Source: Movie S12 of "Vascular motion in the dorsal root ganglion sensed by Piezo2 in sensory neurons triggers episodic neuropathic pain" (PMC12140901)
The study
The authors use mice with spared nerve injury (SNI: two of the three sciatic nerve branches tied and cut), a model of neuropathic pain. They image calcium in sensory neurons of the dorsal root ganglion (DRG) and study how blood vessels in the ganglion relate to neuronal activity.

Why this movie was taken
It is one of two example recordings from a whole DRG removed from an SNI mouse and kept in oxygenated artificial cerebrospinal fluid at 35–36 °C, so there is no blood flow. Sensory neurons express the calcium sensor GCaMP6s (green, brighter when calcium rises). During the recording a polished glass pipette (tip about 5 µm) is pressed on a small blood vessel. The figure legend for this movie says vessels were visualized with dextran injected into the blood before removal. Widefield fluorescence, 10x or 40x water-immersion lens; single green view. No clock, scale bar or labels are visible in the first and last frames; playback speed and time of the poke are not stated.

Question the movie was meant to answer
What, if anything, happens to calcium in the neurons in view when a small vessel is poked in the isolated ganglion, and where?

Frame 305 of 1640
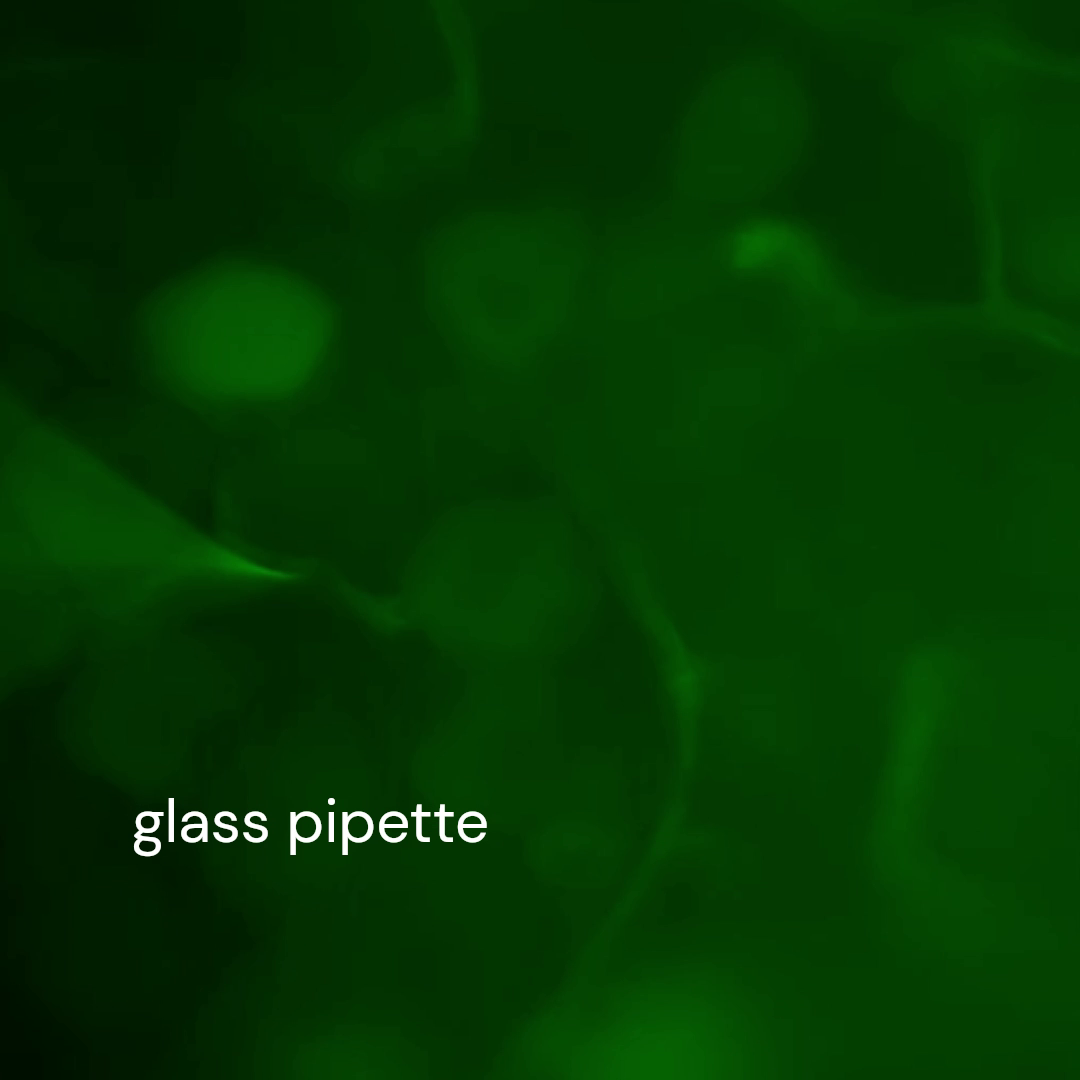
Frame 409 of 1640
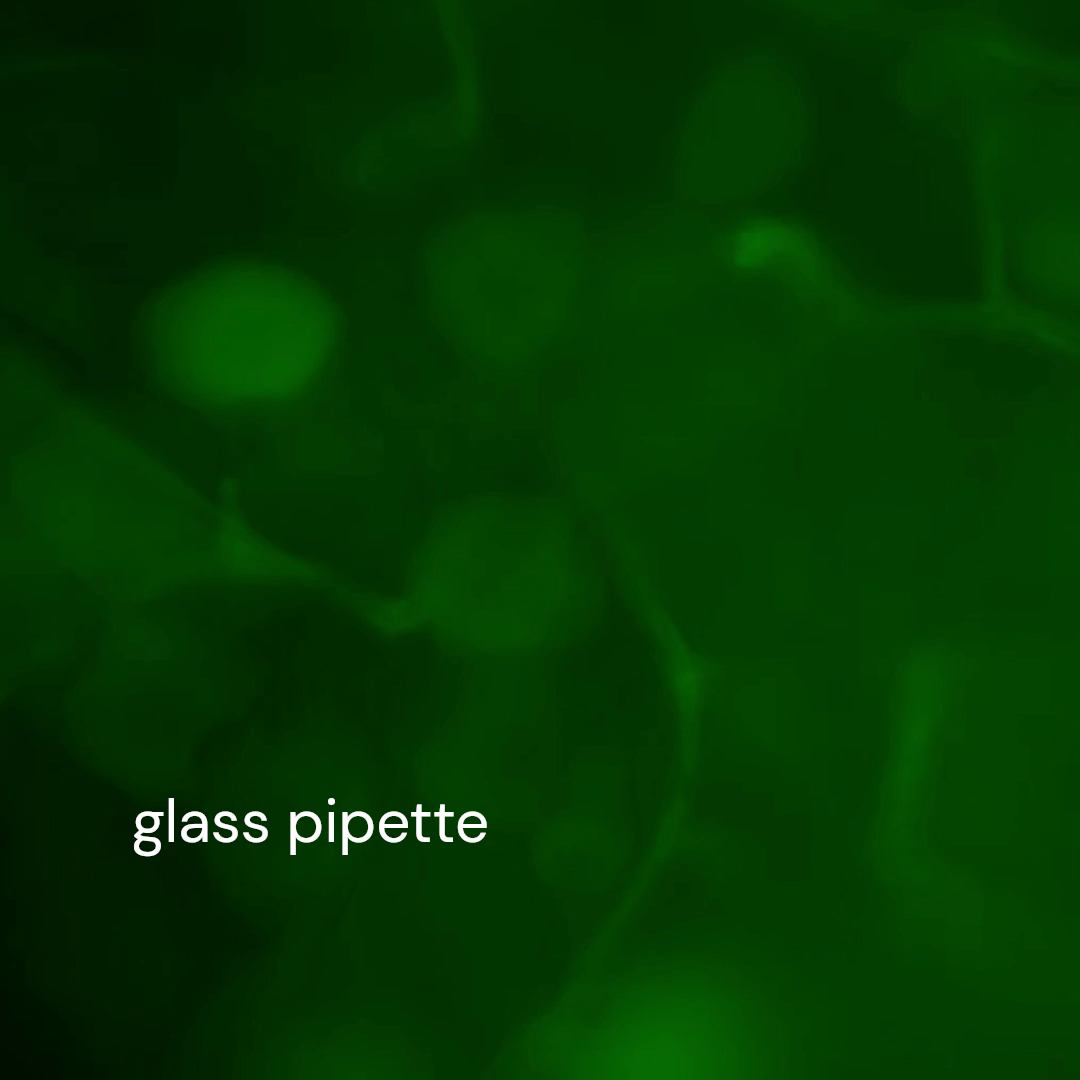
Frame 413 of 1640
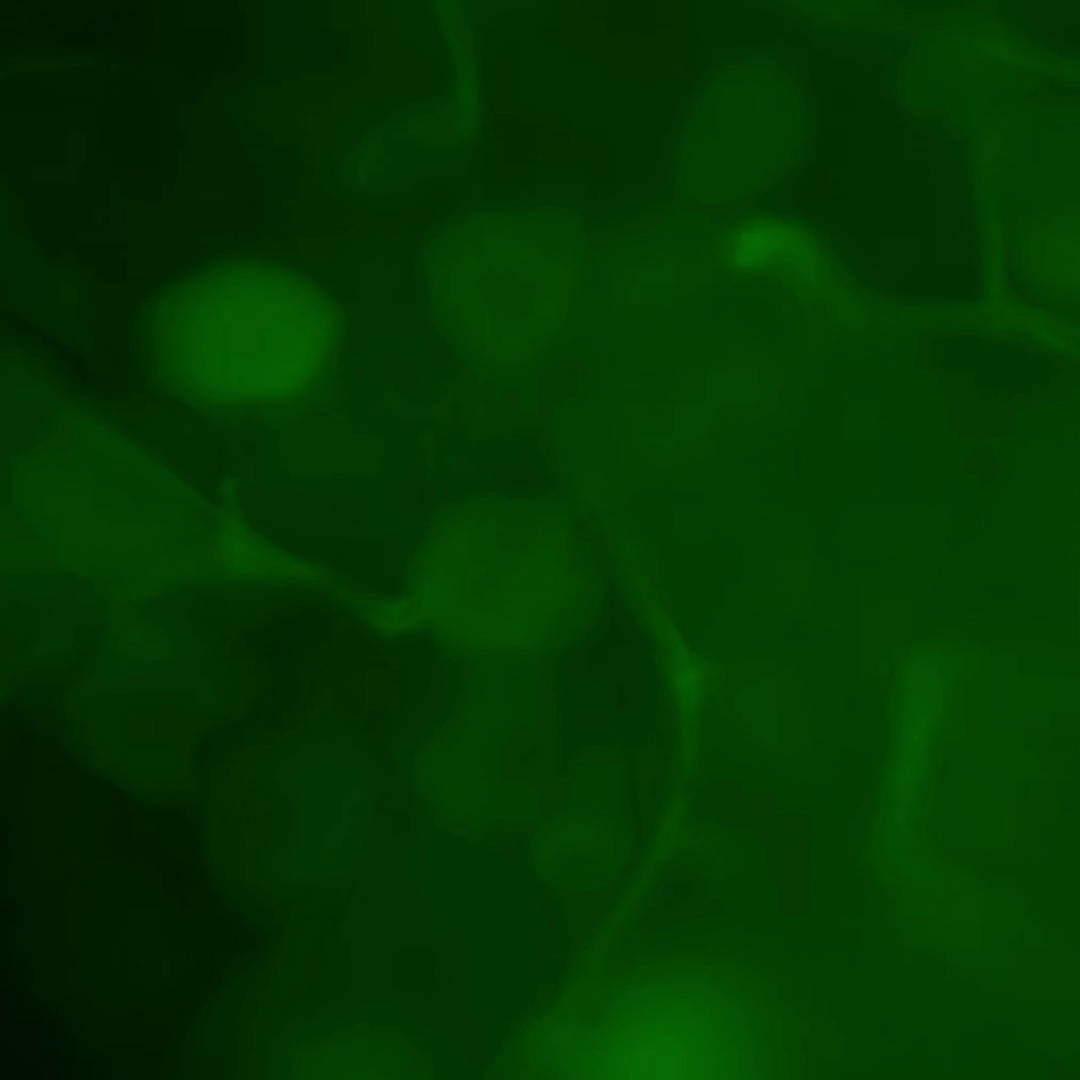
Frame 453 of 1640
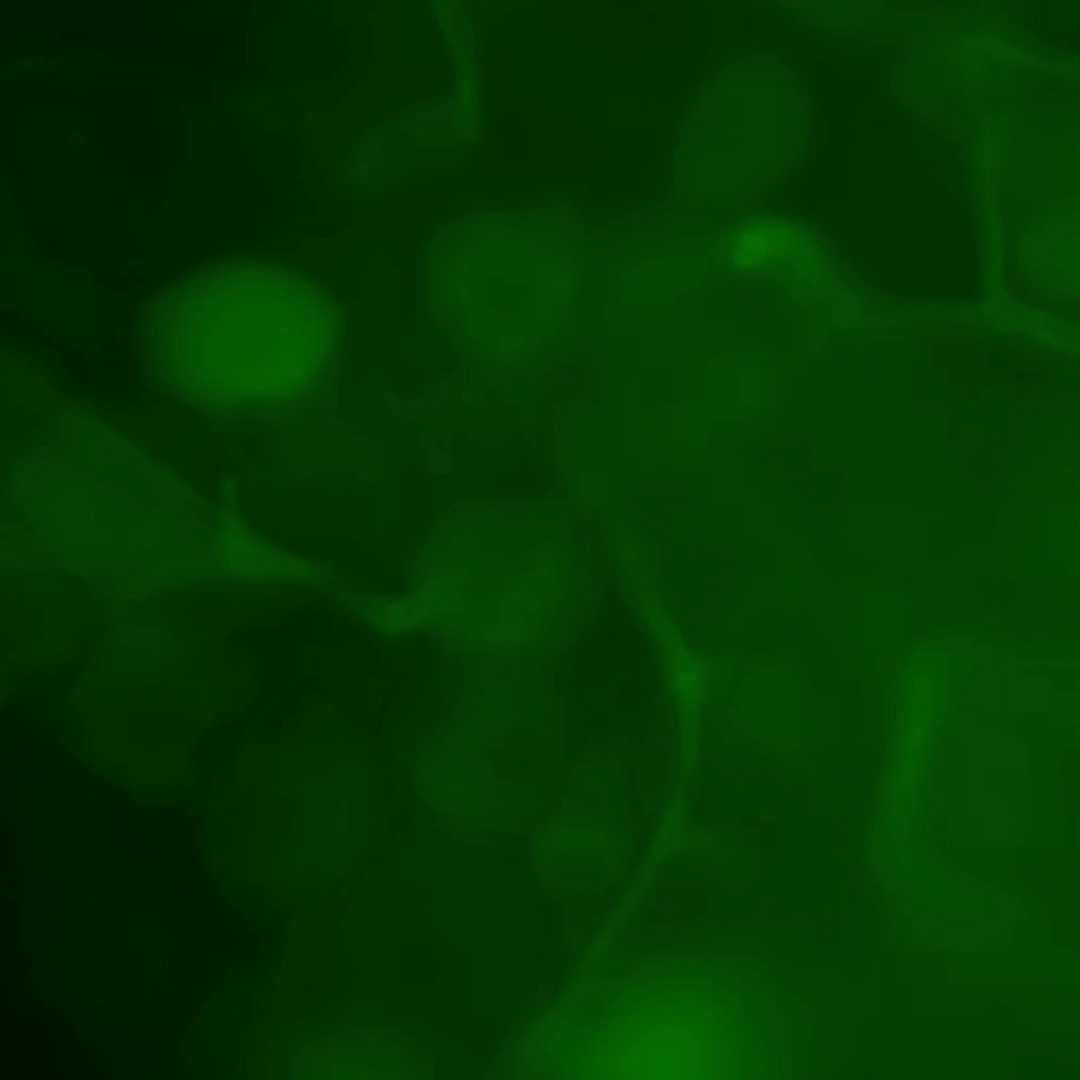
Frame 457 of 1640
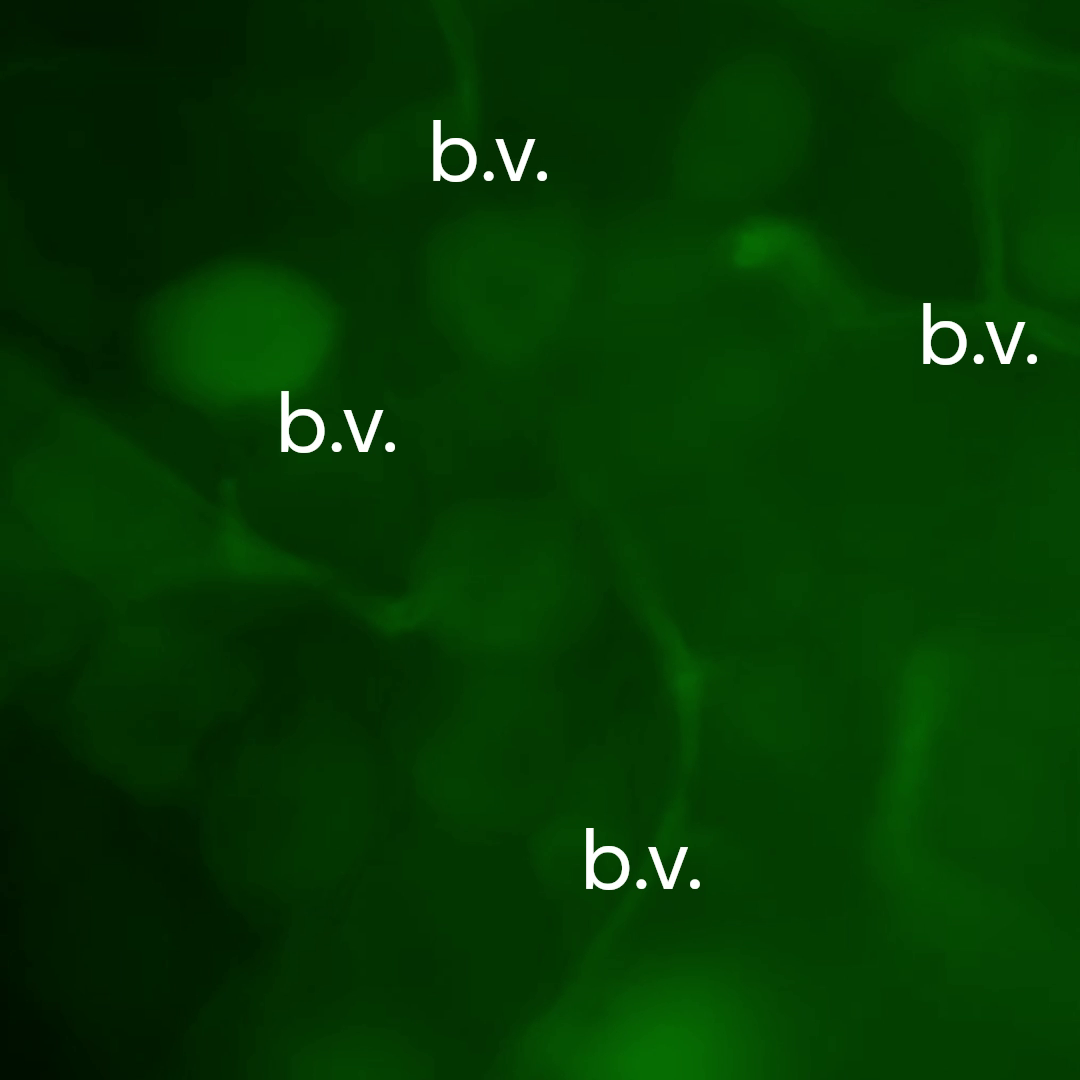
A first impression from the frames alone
The neuron touching the vessel stays quiet while each push is held and rises only afterwards or on easing. Seen: three episodes of tip glow with vessel fading (about 256-300, 490-620, 1240-1310) pass with little or no rise in this cell. Rises follow from about 385, near 700, and from about 1309 as the third push eases. Inference: direct stretch-gated entry during compression should appear early, so release of strain, vessel recoil or refilling, or a slow mediator is more likely. The delays are unequal and the cell also fires between pushes (about 1149), so the link rests on only three episodes. Compression may also push the soma slightly out of focus and hide a weak rise.

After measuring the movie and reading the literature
Neuron stays dark during pushes, brightens afterwards
In one isolated mouse ganglion, a nerve cell beside a poked blood vessel showed no calcium rise during three of three pushes and brightened after each, once exactly as the push was released, but it also brightened twice with no push, so a true release response is not shown.

Said first: the decisive test, many pushes with varied hold lengths, cannot be run on this movie, and the one timing test available does not exclude chance for the silence (P=0.27).

The neuron at the end of the poked vessel behaves as the first reader described. Three times the pipette tip flares, the vessel between tip and cell fades, and landmarks shift by a few pixels and return. This is best read as indentation. In 3 of 3 holds the neuron does not brighten: 65.9 before and 65.9 during, 67.8 and 65.8, 83.3 and 82.9. It then peaks at 72.7, 94.3 and 98.1. No brief rise accompanies the push starts.

Whether release causes the rises is a different matter. They start about 90, 55 and 0-3 movie frames after withdrawal begins, and about 135, 190 and 76 frames after the push begins; neither clock is constant. Only 1 of 3 is locked to release. That one is striking: the cell lifts off at frame 1303, the step in which the tip starts to move, and a difference image shows its whole soma filling while other neurons show mainly edge shifts. The lower-left neuron brightens about 30 frames later, but not after the other two releases. Against a release rule, 2 of the cell's 5 rises, at about 1140 and 1490, had no push, and at least one release coincidence is expected 11% of the time. Two other neurons brighten slightly just before and as the second push begins, so quiet during pushing is a statement about this one cell.

The argument against direct stretch entry is only partly sound: a slow vascular or network response would also be silent early. The paper reports in vivo clusters starting 5-20 s after the poke starts, calls the slowness unexplained, and Figure 5D shows cells climbing during stimuli described as about one minute. If the pushes here are shorter than that delay, rises fall after release for a trivial reason. The movie has no clock, so this is inference.

Other movies cannot settle it: none of four opened marks push and release. Figure 5H and Figure S5 give stills only.

Unloading responses are known in cultured gut neurons (PMC4569744). I found none for DRG somata and vessel poking. The observation stands for one cell; a release cause is possible, at about one in five.

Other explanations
1. True release response, from recoil or refilling (about 22%). For: step-locked, whole-soma rise at the third withdrawal; the lower-left neuron also rises about 30 frames later. Against: 1 of 3 releases only; rises 1 and 2 lag by about 90 and 55 frames; P=0.11 for at least one such coincidence.
2. Bursts unrelated to the pushes (about 22%). For: 2 of 5 rises without a push; P=0.27. Against: the third coincidence; ex vivo clusters in 6 of 7 SNI ganglia and 0 of 8 normal (paper).
3. Focus or shading hides a hold rise, or the glow is a lifted rather than pressed pipette (about 6%). For: tissue shifts by a few px, the pipette body shades the lower-left cell, and no depth record exists. Against: soma stays visible, wide aperture shows at most +0.7, the third rise fills only this soma, rises 1 and 2 start with the view settled, and the vessel fades with reversible displacement.
Direct stretch entry: no sustained or clear brief entry was seen in this cell, but a small fast one could be missed.

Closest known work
Nearest opened: PMC4569744, cultured guinea pig myenteric neurons fire again when a von Frey hair is retracted, at a spike frequency similar to loading. Same: a response to unloading. Different: gut neurons, direct contact, and neurons responding to both phases. PMC12140901 (source, opened): same movie and a delayed poke response, measured from push start without splitting hold and release. PMC10531961 (opened by keyword): review of fast Piezo inactivation; the passages read say nothing on release. PMC11826069 (abstract opening only): calcium imaging of brush responses. Searches 20-22, 29, 30 and 36 found no report of a DRG soma responding to release of a vessel poke. Left as new: one cell in one movie, quiet in 3 of 3 holds and release-locked in 1 of 3.

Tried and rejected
Raw frame period: folding gave only weak peaks, and a 60-frame pattern, probably video coding, dominates; no seconds are claimed. Automatic onset detection over 9 regions: its look-ahead of about 21 frames dates onsets early, so its HOLD flag at 1285 for this cell is the 1303 rise; small 3-unit drifts in two other regions during hold 3 (right cell, band) are real in the trace but not clear transients. Tip maximum is invalid at about 490-901 because of white labels (sharpness at 457-901). Registration fails on the cell when it brightens. Splices: no obvious cut at the rises. S8 per-cell times are contaminated by a view shift and debris. My earlier reading that the lower-left cell merely recovers from shading at the third release is weakened: it brightens as a soma after background has settled.

